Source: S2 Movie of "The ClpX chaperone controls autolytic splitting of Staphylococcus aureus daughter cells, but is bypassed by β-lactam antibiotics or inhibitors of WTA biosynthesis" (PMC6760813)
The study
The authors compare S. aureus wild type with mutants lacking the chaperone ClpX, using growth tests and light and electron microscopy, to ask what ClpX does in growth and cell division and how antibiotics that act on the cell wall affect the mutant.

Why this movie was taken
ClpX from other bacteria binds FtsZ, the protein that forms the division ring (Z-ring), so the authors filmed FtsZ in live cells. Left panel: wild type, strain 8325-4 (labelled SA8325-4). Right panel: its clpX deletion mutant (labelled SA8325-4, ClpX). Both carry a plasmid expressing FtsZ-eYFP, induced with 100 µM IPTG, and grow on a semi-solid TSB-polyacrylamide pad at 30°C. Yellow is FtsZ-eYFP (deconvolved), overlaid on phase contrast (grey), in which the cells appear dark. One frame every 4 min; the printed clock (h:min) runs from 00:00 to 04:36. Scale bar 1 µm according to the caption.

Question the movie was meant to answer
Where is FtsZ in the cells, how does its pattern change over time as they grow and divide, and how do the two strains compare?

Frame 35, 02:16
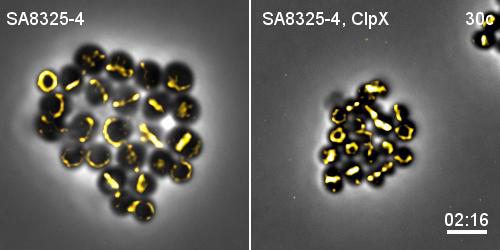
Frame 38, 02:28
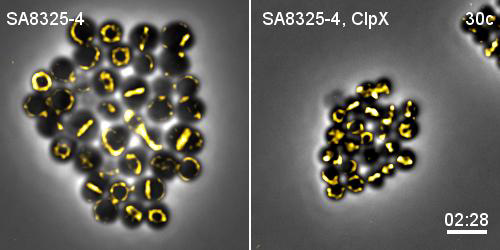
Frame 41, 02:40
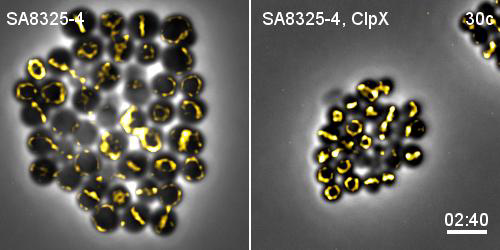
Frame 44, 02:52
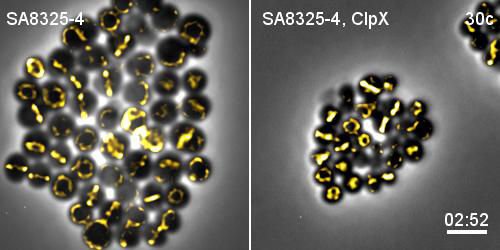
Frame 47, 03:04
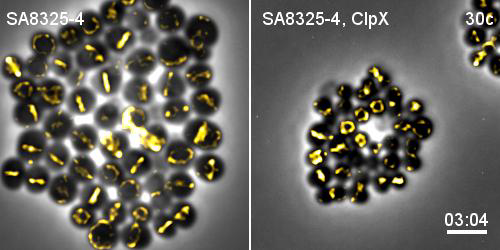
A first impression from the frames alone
Mutant cells lyse while carrying a midcell FtsZ band or as two-lobed bodies, so the weak point looks like a late division step rather than ring assembly. Seen: dark cells with FtsZ bands or patches turn pale and FtsZ-poor within about one frame interval while neighbours hold position (clearest at 02:08, 03:40 and 04:32). Two were two-lobed (03:40, 04:20). Survivors keep forming and closing rings. Known: daughter release in this species needs a finished septum and controlled wall cutting. Inference: without ClpX, wall splitting may outrun septum closure. Crowded cases could be defocus or displacement.

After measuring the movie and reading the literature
Mutant staph cells burst with FtsZ present
In a film of staph bacteria lacking the ClpX chaperone, six cells that we followed turned into pale shells within about 4-8 minutes while the division protein FtsZ was still in them, which fits the bursting during daughter-cell splitting that the authors already describe, although this film alone does not prove the cause.

What this film cannot test comes first: it has no dye for membrane rupture and no label for the septum, and my attempt to count ghosts automatically failed, giving more false hits in the crowded wild type than in the mutant. Cause and lysis rate are therefore untested here.

What is seen is real. I followed six clpX mutant cells, chosen by eye at colony edges, and all six went from dark to pale within one or two 4-minute frames while still carrying FtsZ. At the upper right, phase grey goes from 0 to 84 and FtsZ from 61 pixels to none between frames 55 and 56. Neighbours keep their contrast, so defocus and bleaching do not explain these cells. By eye, no persistent ghost appears at the wild-type edge while it is in view.

The link to splitting rests on one cell of six. At the upper right a ring narrows, the cell becomes two-lobed with FtsZ between the lobes, and one frame later it is a ghost. Against this, another two-lobed pair with FtsZ across its join survived to the end of the film. A central band is also common in living mutant cells (38-50%). The six bursting cells had more FtsZ than the median cell (6 of 6), but were not clearly more central (5 of 6) and tended to be less elongated, that is less band-like (only 1 of 6 above median). Because the cells were hand-picked, I make no claim about stage.

The source paper supplies the missing evidence and the same explanation. It reports 16% spontaneous lysis in micro-colonies, ghosts torn at the tips of unfinished septa, FtsZ retained at the septum in prematurely split cells, and growth rescue by loss of the Sle1 wall-cutting enzyme. It also corrects the reader: premature splits occur almost only in cells with EARLY septa (Fig 4B), and the model stalls there, so 'a late division step' is not supported. 'Rather than ring assembly' agrees with the authors. The phase-only companion movie shows ghosts in untagged mutant cells, so the FtsZ fusion is not the sole cause. Later papers repeat or model this failure.

What is left as new is a small timing detail in six selected cells, that FtsZ is present up to the last dark frame or two, which the published model already expects. One cell perhaps pales in two steps, but a single frame cannot tell this from leakage or rotation. The finding is sound as an observation, already explained, and scored low.

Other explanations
1. Lysis independent of division stage: not excluded by the movie (about 25%). For: high base rate of central FtsZ, no band-like excess, one surviving two-lobed pair. Against: E2 and the paper's electron microscopy.
2. Defocus or displacement: unlikely for the six edge cells (under 5%; neighbours unchanged, ghosts keep an outline). Likely for most pale interior cells in both panels.
3. FtsZ-eYFP toxicity contributes: about 25%. For: E6's abnormal patch and the paper's remark that expression seems toxic in SA564 clpX. Against it as sole cause: untagged clpX cells also pale in S1.
4. Sealed daughters lysing one after the other: under 10%. E3 at f65 looks stepwise, but in E1 the dark-pixel count does not fall at f32 (145, 153, then 73). Slow leakage or rotation explains E3 as well.
5. Bleaching or display scaling: rejected; phase contrast changes in single cells only.

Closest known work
PMC6760813 (source; passages and figures opened) is the nearest: same mutant, same movie, same explanation. Left as new: only the timing detail that FtsZ signal is present up to the last dark frame(s) in six hand-picked cells, which its Fig 8 model already expects.
PMC12755775 (passages opened): loss of CxaR raises Sle1 and gives premature splitting and lysis; different gene, SIM still images.
PMC12607732 (passages opened): mechanical model of premature splitting that cites the clpX result; theory.
PMC12443321, PMC7187620, PMC6848492 (not opened; search openings only): ClpXP control of Sle1, ClpX at the septum.

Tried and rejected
Automatic ghost counts in both panels: non-specific, more hits in wild type and E2 missed, so no rate comparison. FtsZ-stage bias: amount 6 of 6 above median, central 5 of 6, elongation 1 of 6; selected cells, crude descriptors, ring/band/patch not separated, so not claimed. Two-lobed form as a predictor of death: one such pair survived. f62 left-edge ghost: displaced, not fresh. Stepwise lobe loss: 1 of 6 at best.

